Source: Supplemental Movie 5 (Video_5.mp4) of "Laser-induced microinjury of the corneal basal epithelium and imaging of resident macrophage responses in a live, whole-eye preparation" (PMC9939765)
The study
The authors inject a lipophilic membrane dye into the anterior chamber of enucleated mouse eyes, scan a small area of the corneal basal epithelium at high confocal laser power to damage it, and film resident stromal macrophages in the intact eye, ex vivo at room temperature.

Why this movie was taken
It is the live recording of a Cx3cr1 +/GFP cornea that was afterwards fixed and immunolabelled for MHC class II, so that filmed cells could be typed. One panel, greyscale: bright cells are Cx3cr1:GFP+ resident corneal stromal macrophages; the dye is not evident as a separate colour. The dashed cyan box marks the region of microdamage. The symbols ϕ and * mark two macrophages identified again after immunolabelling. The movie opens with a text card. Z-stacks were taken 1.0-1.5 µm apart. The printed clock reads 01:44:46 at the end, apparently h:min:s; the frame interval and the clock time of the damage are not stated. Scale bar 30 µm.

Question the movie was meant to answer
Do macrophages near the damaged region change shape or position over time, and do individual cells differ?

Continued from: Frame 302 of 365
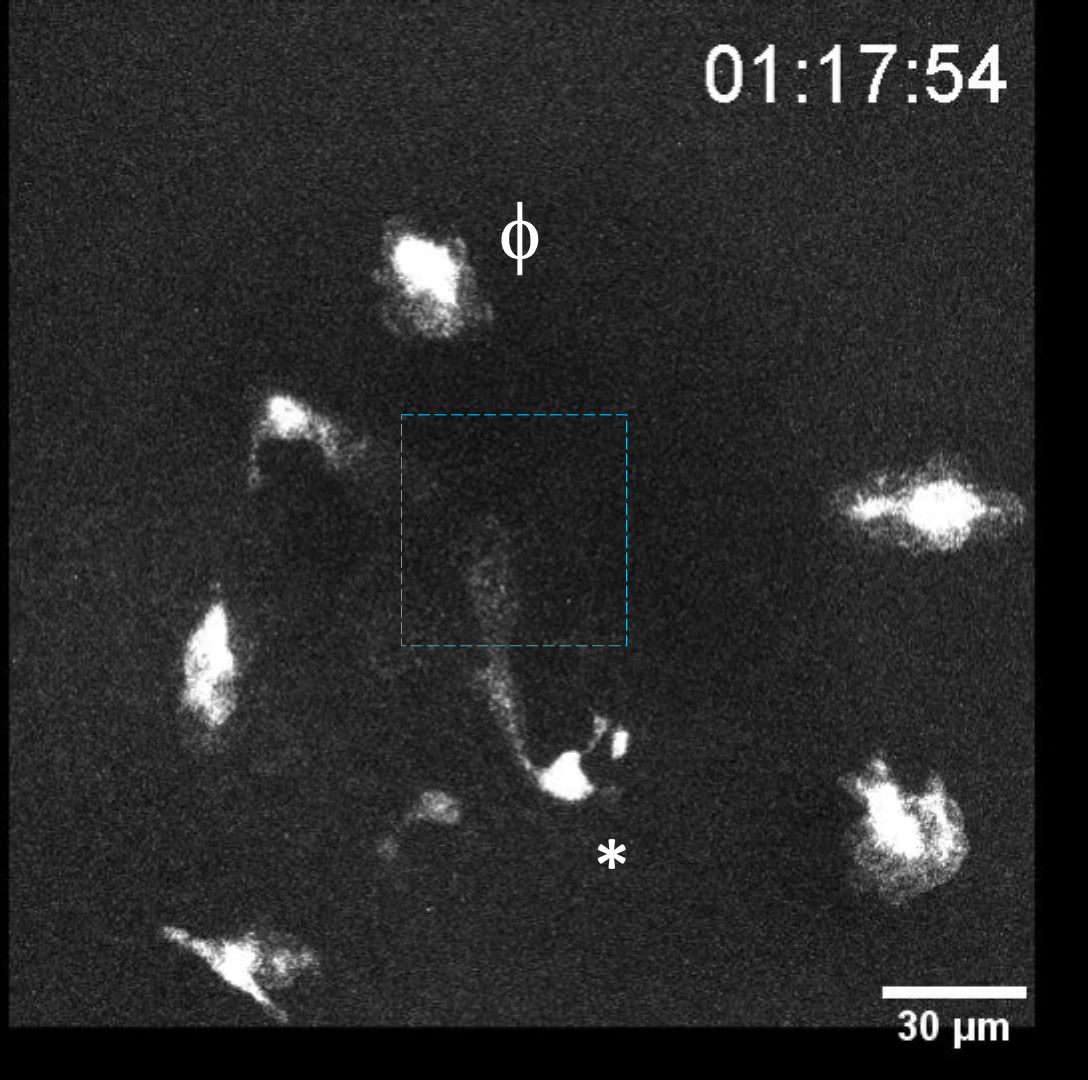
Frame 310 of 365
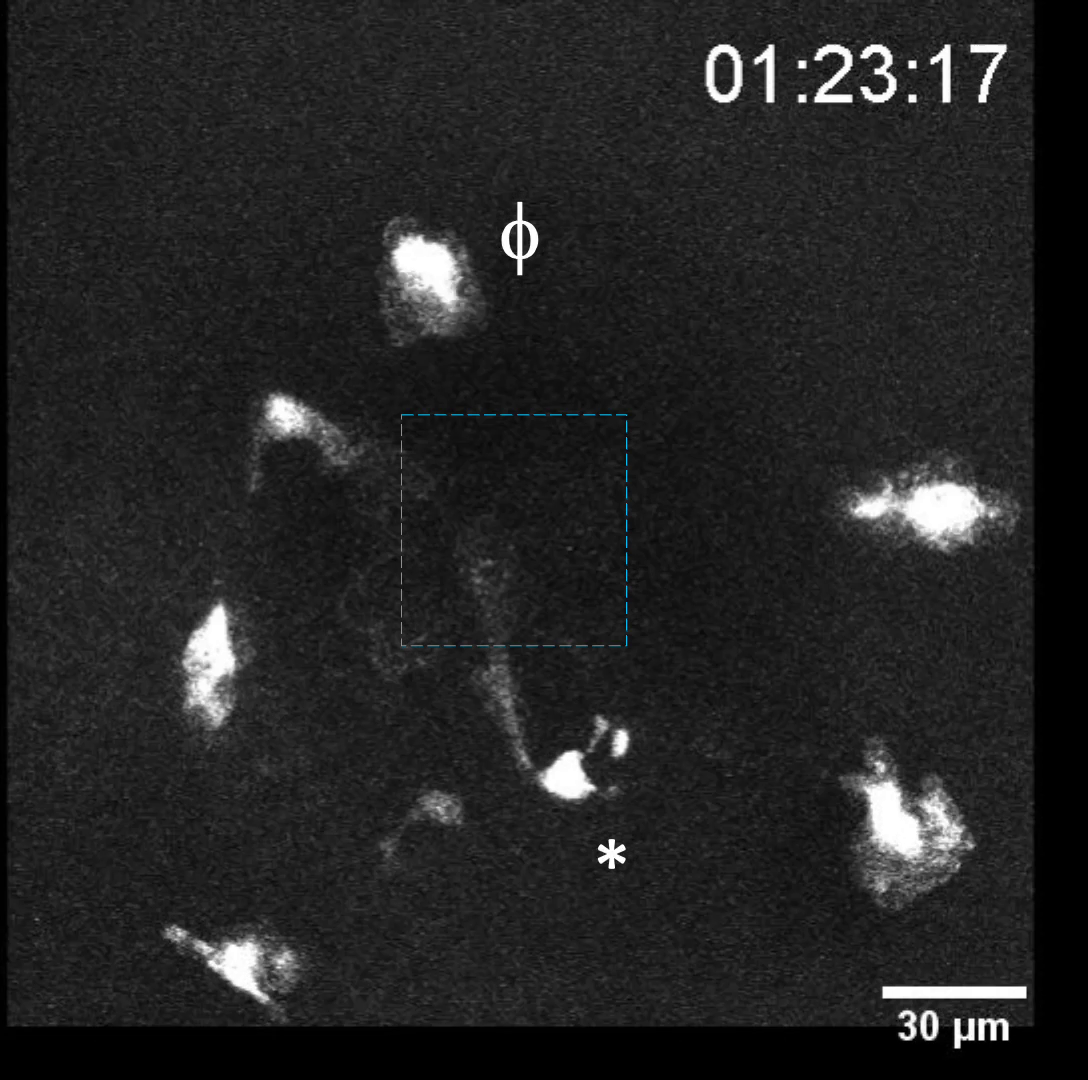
The \* macrophage holds its reach in the damaged area and reshapes the end, so the dim column I described was probably real. By 01:20:36 its end forms a rounded, hollow-looking head, and by 01:23:17 this has spread wider while its front stays near 25 µm inside the box. Membrane probably broadens into a thin sheet behind a front that no longer advances. The front has now kept this depth to within a few micrometres since 01:09:51, and the body stays anchored.

The neighbour's veil is again traceable about 7 µm into the box, supporting intermittent visibility over lasting withdrawal. The faint loops outside the box, between it and \*, stand out strongly in the quiet 01:23:17 image and occupy the same place as before, so they are a persistent thin structure; their parent cell still cannot be traced.

Away from the damage, the lobed cell extends its knobbed process by about 3 µm and draws its side lobe to a point, while the macrophage with two thin spikes pulls in and rounds its side veil. ϕ grows a small far-side lobe and reshapes its fringe without advancing.

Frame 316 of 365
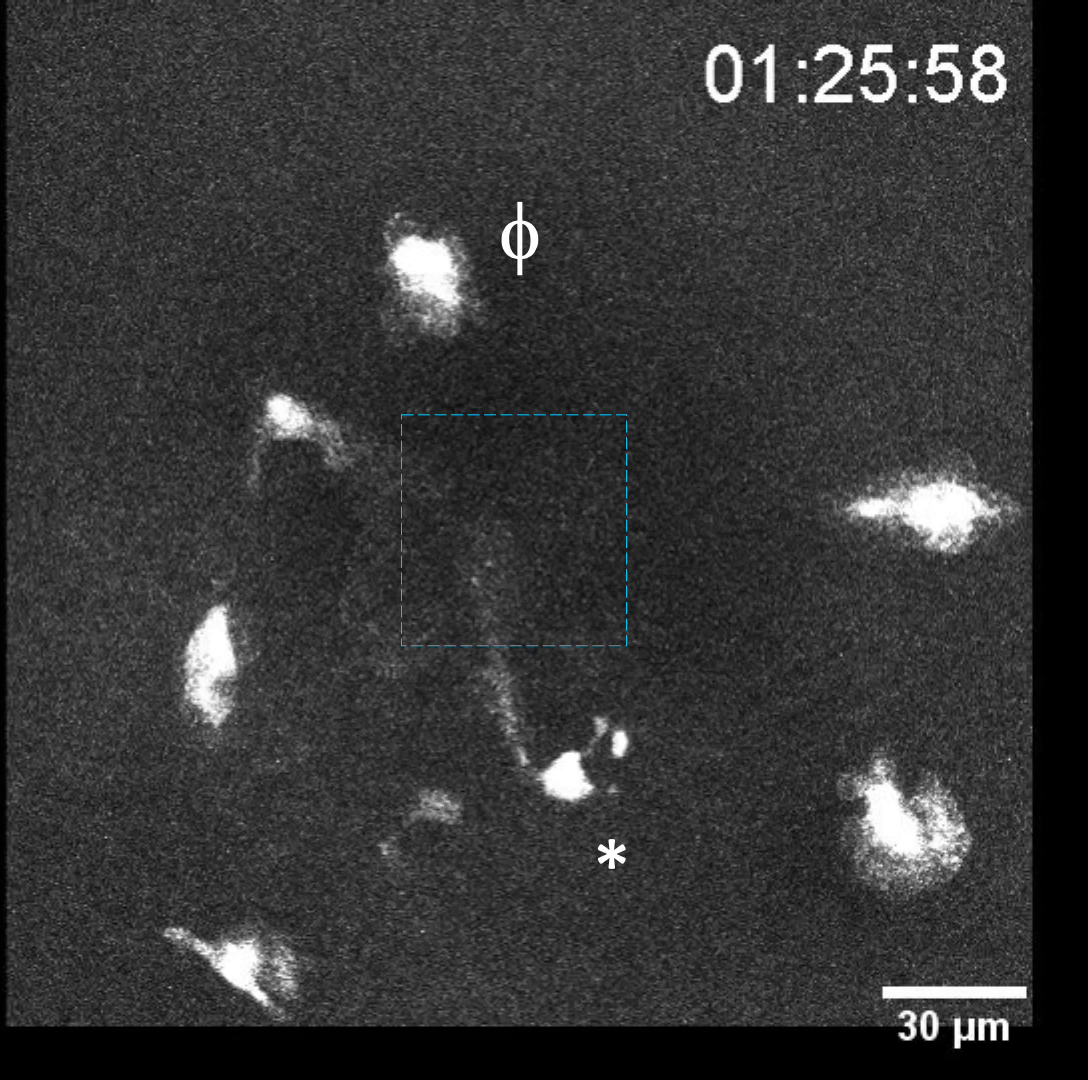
The \* macrophage still holds its tip in the damaged area: the front remains about 25 to 26 µm inside the box 2 min 41 s later, with no withdrawal. The head is dimmer and its outline incomplete, but added noise could account for that, so thinning of the membrane sheet is not established. The body stays anchored. The neighbour's veil can no longer be followed clearly into the box, which leaves its contact unresolved again.

The clearest remodelling is away from the injury. The lobed cell draws its pointed side lobe back into a rounded margin and shortens its knobbed process by about 3 µm, undoing its last extension. The elongated cell smooths its beaded process into a taper without lengthening it toward the damage, probably as cytoplasm redistributes along it. ϕ's damage-facing fringe looks narrower, partly perhaps from noise, and its body does not move. These reversals fit local surveillance.

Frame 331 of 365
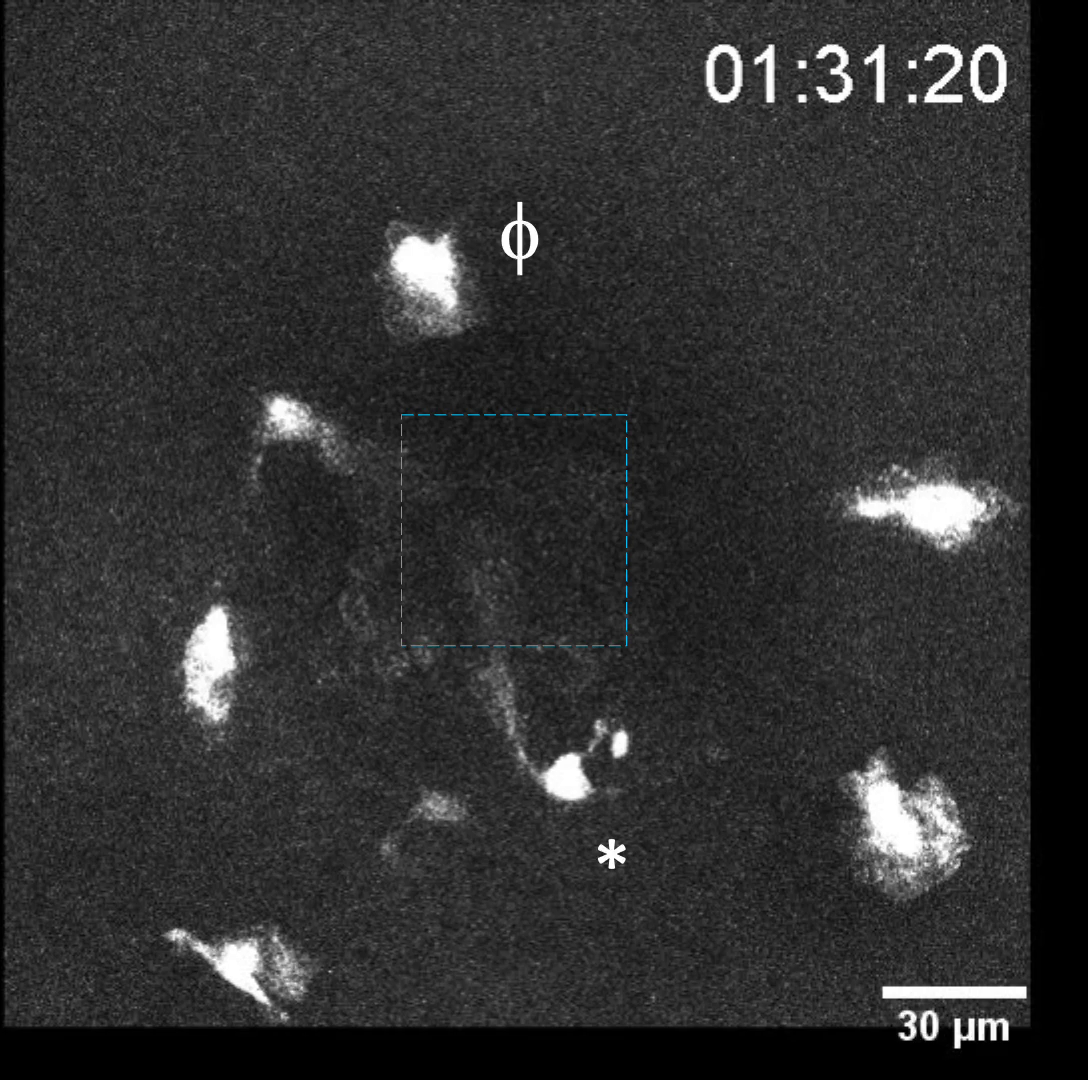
The \* macrophage keeps its front in the damaged area through both steps: it lies about 25 to 27 µm inside the box at 01:28:39 and still near 25 µm at 01:31:20. Only the brighter inner part of the tip looks shorter, leaving a dim looped head with faint membrane ahead of it, so the sheet has probably thinned or shifted slightly in depth rather than retracted. The stalk persists and the body stays anchored.

The faint loops between \* and the neighbour show again near the box corner, in the same place as before, which fits persistent thin membrane, but their parent cell remains unknown. The neighbour's veil blurs toward the box without a clear tip.

Away from the damage, the lobed cell raises its side lobe into a folded, angular sheet, the elongated cell forms a beaded fringe along one flank, and ϕ develops corners on its far side. None relocates, which again fits local surveillance.

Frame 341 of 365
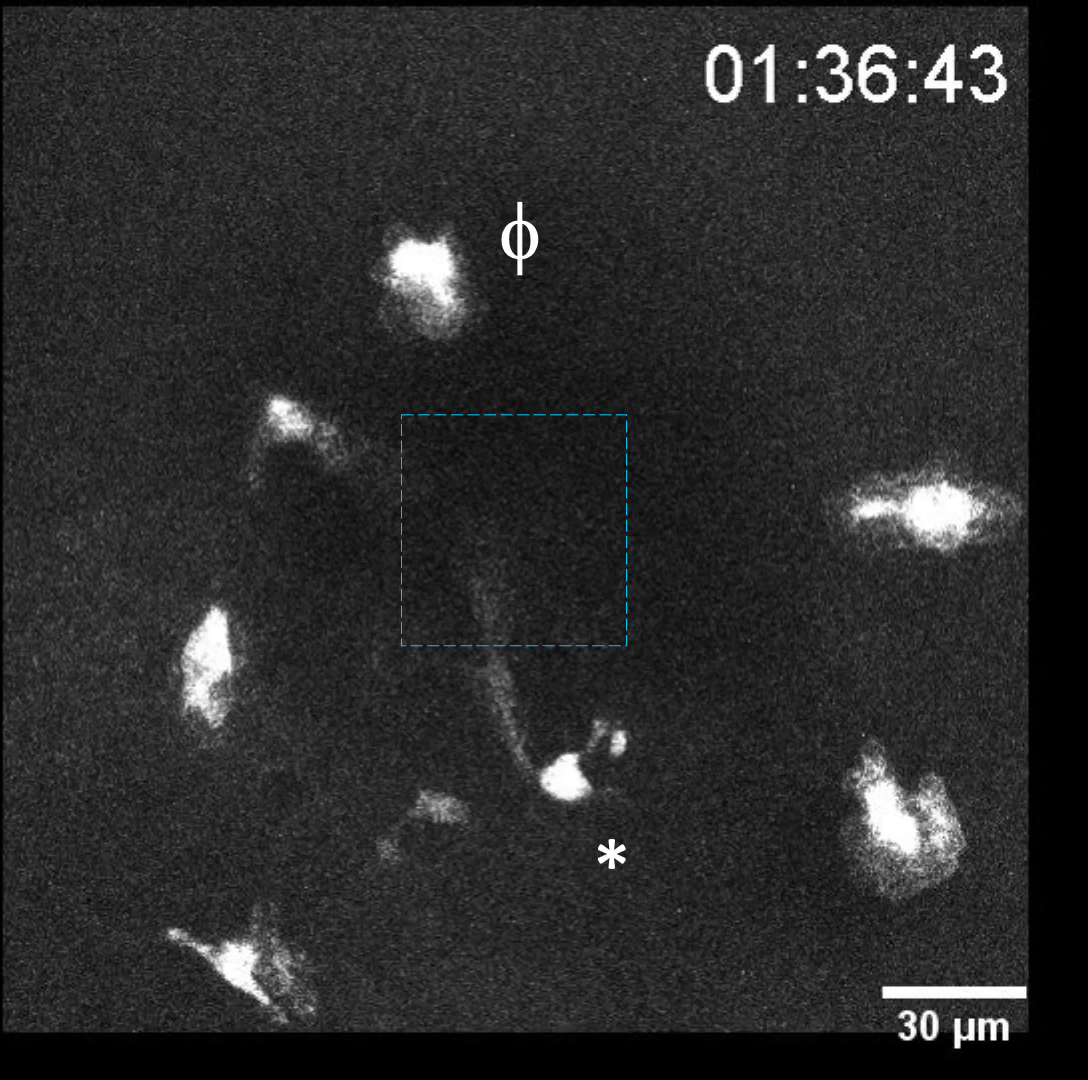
The \* macrophage keeps its anchored stalk and a dim process in the damaged area. A hollow-looking head reaches about 25 µm inside the box at 01:34:02. By 01:36:43 only a narrow column is distinct, with faint haze ahead, but this image is too noisy at the tip to tell a retraction from a thinner sheet.

The loops between \* and the neighbour weaken at 01:34:02 and are faintly traceable again at 01:36:43, so they probably thinned or left the imaged depth briefly. The neighbour's contact remains unresolved. Tissue around the damage is now more than a quarter darker than distant stroma, so fading near it is weak evidence of withdrawal.

Away from the damage, the lobed cell narrows its upper process into a finger, then deepens the cleft beside its side lobe. The spiked cell splays its rounded veil into ragged projections, and the elongated cell spreads a fringe around its body. ϕ stays in place. Actin-driven surveillance probably continues in all of them after more than 90 minutes ex vivo.

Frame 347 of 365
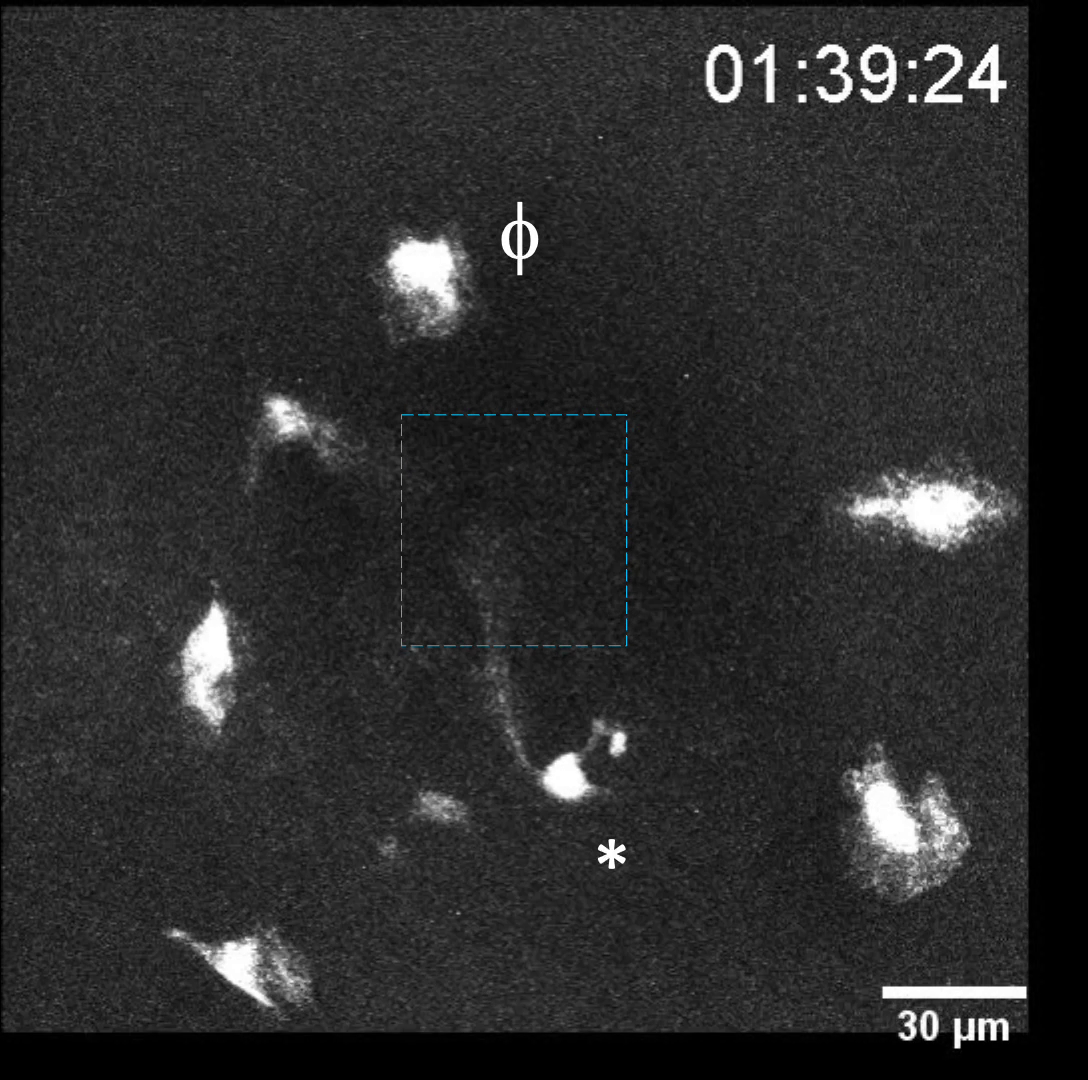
The \* macrophage again shows a broad tip deep in the damaged area. In this 2 min 41 s step, the narrow column gives way to a dim, mottled head about 12 µm wide, its front at about 25 µm inside the box. The head is back at the depth measured before the noisy 01:36:43 image, so it probably never withdrew and was only too thin or noisy to see. The stalk looks thinner and fainter, so cytoplasm may have moved forward along it, although a small depth shift could do the same. The body stays anchored, and the steady depth of the front still suggests a limit set by a signal or a barrier.

The neighbour's veil stops short of clear entry into the box. Elsewhere, a spindle-shaped macrophage pushes out a thin spike of about 4 µm, not aimed at the damage, and the spiked cell gathers its ragged projections into a smoother veil. ϕ squares off its fringe without advancing, which again fits local surveillance.

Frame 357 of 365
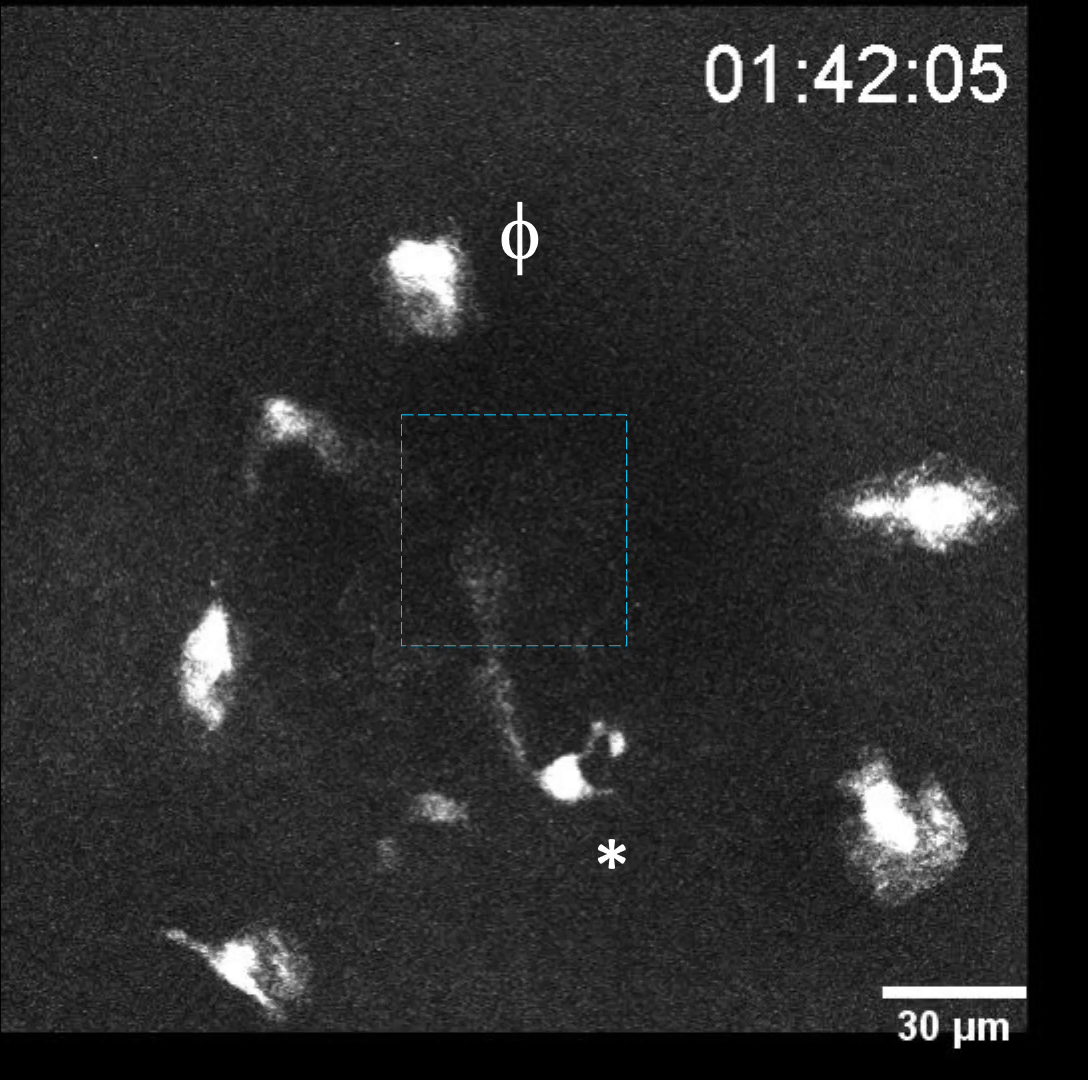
The \* macrophage holds its tip deep in the damaged area through this 2 min 41 s step. Its dim, mottled head still reaches about 24 µm inside the box. The head now looks more compact and the stalk is nearly lost at the box edge, probably because the neck has thinned or left the imaged depth; the persistent head argues against retraction. On the side of its body away from the damage, \* shows a sharper thin spike, so even this directed cell keeps probing elsewhere. The faint loops near the box corner are again traceable.

The neighbour's veil thickens near its body but fades about 10 µm short of the box. Away from the damage, the lobed cell shortens its upper finger by about 2 µm into a blunt, broader end, and the spiked cell's veil opens into a rounder, gapped sheet. The spindle-shaped cell's new spike thins to a faint dot, so that extension was brief. ϕ only smooths its margin, and no body relocates.

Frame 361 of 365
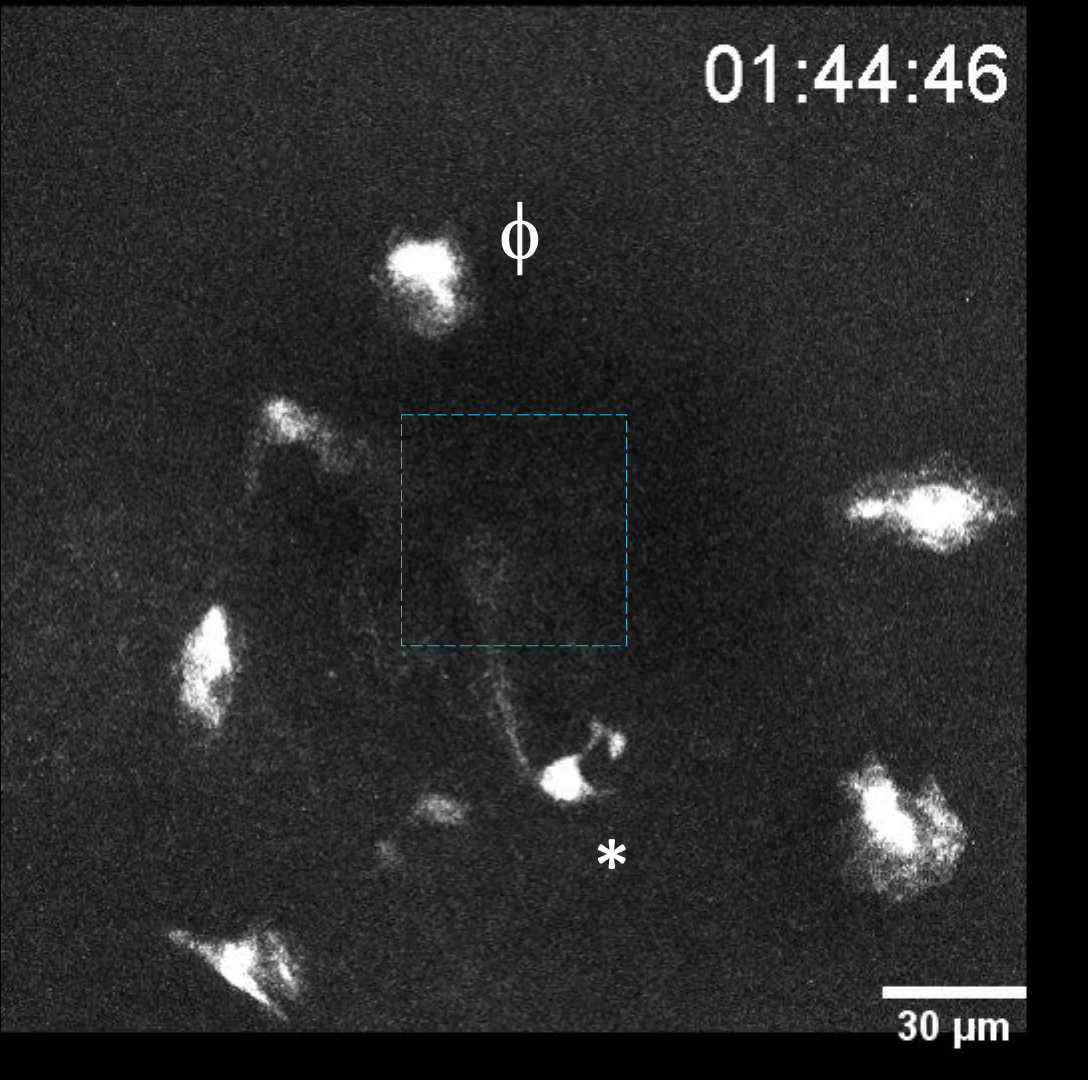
The \* macrophage ends the recording still reaching into the damaged area. Its head remains about 24 µm inside the box but is dimmer and hollow-looking, consistent with a membrane sheet thinning around a held front, or with slight depth loss. The stalk is again traceable to the box edge, so its near-loss at 01:42:05 was not lasting withdrawal. The spike on its far side fades, probably another brief probe.

The faint loops between \* and the neighbour are still present in the same place, so they are very probably real thin membrane, though their parent cell is unknown. The neighbour's veil still stops short of the box.

Elsewhere, the lobed cell draws its side lobe to a point, the spiked cell folds its rounded veil into angular strands, and ϕ trims its damage-facing fringe without advancing.

Over the recording, shape therefore changes far more than position: only \* sustains a long reach, about 30 µm beyond its starting outline, whereas ϕ and the distant cells never go more than about 8 µm beyond theirs. Macrophages in the same study's undamaged cornea reach out by a similar 3 to 7 µm within an hour, so the fringe changes of the other cells need no injury signal. This fits the authors' labels, but two typed cells cannot show that MHC class II level explains the difference.

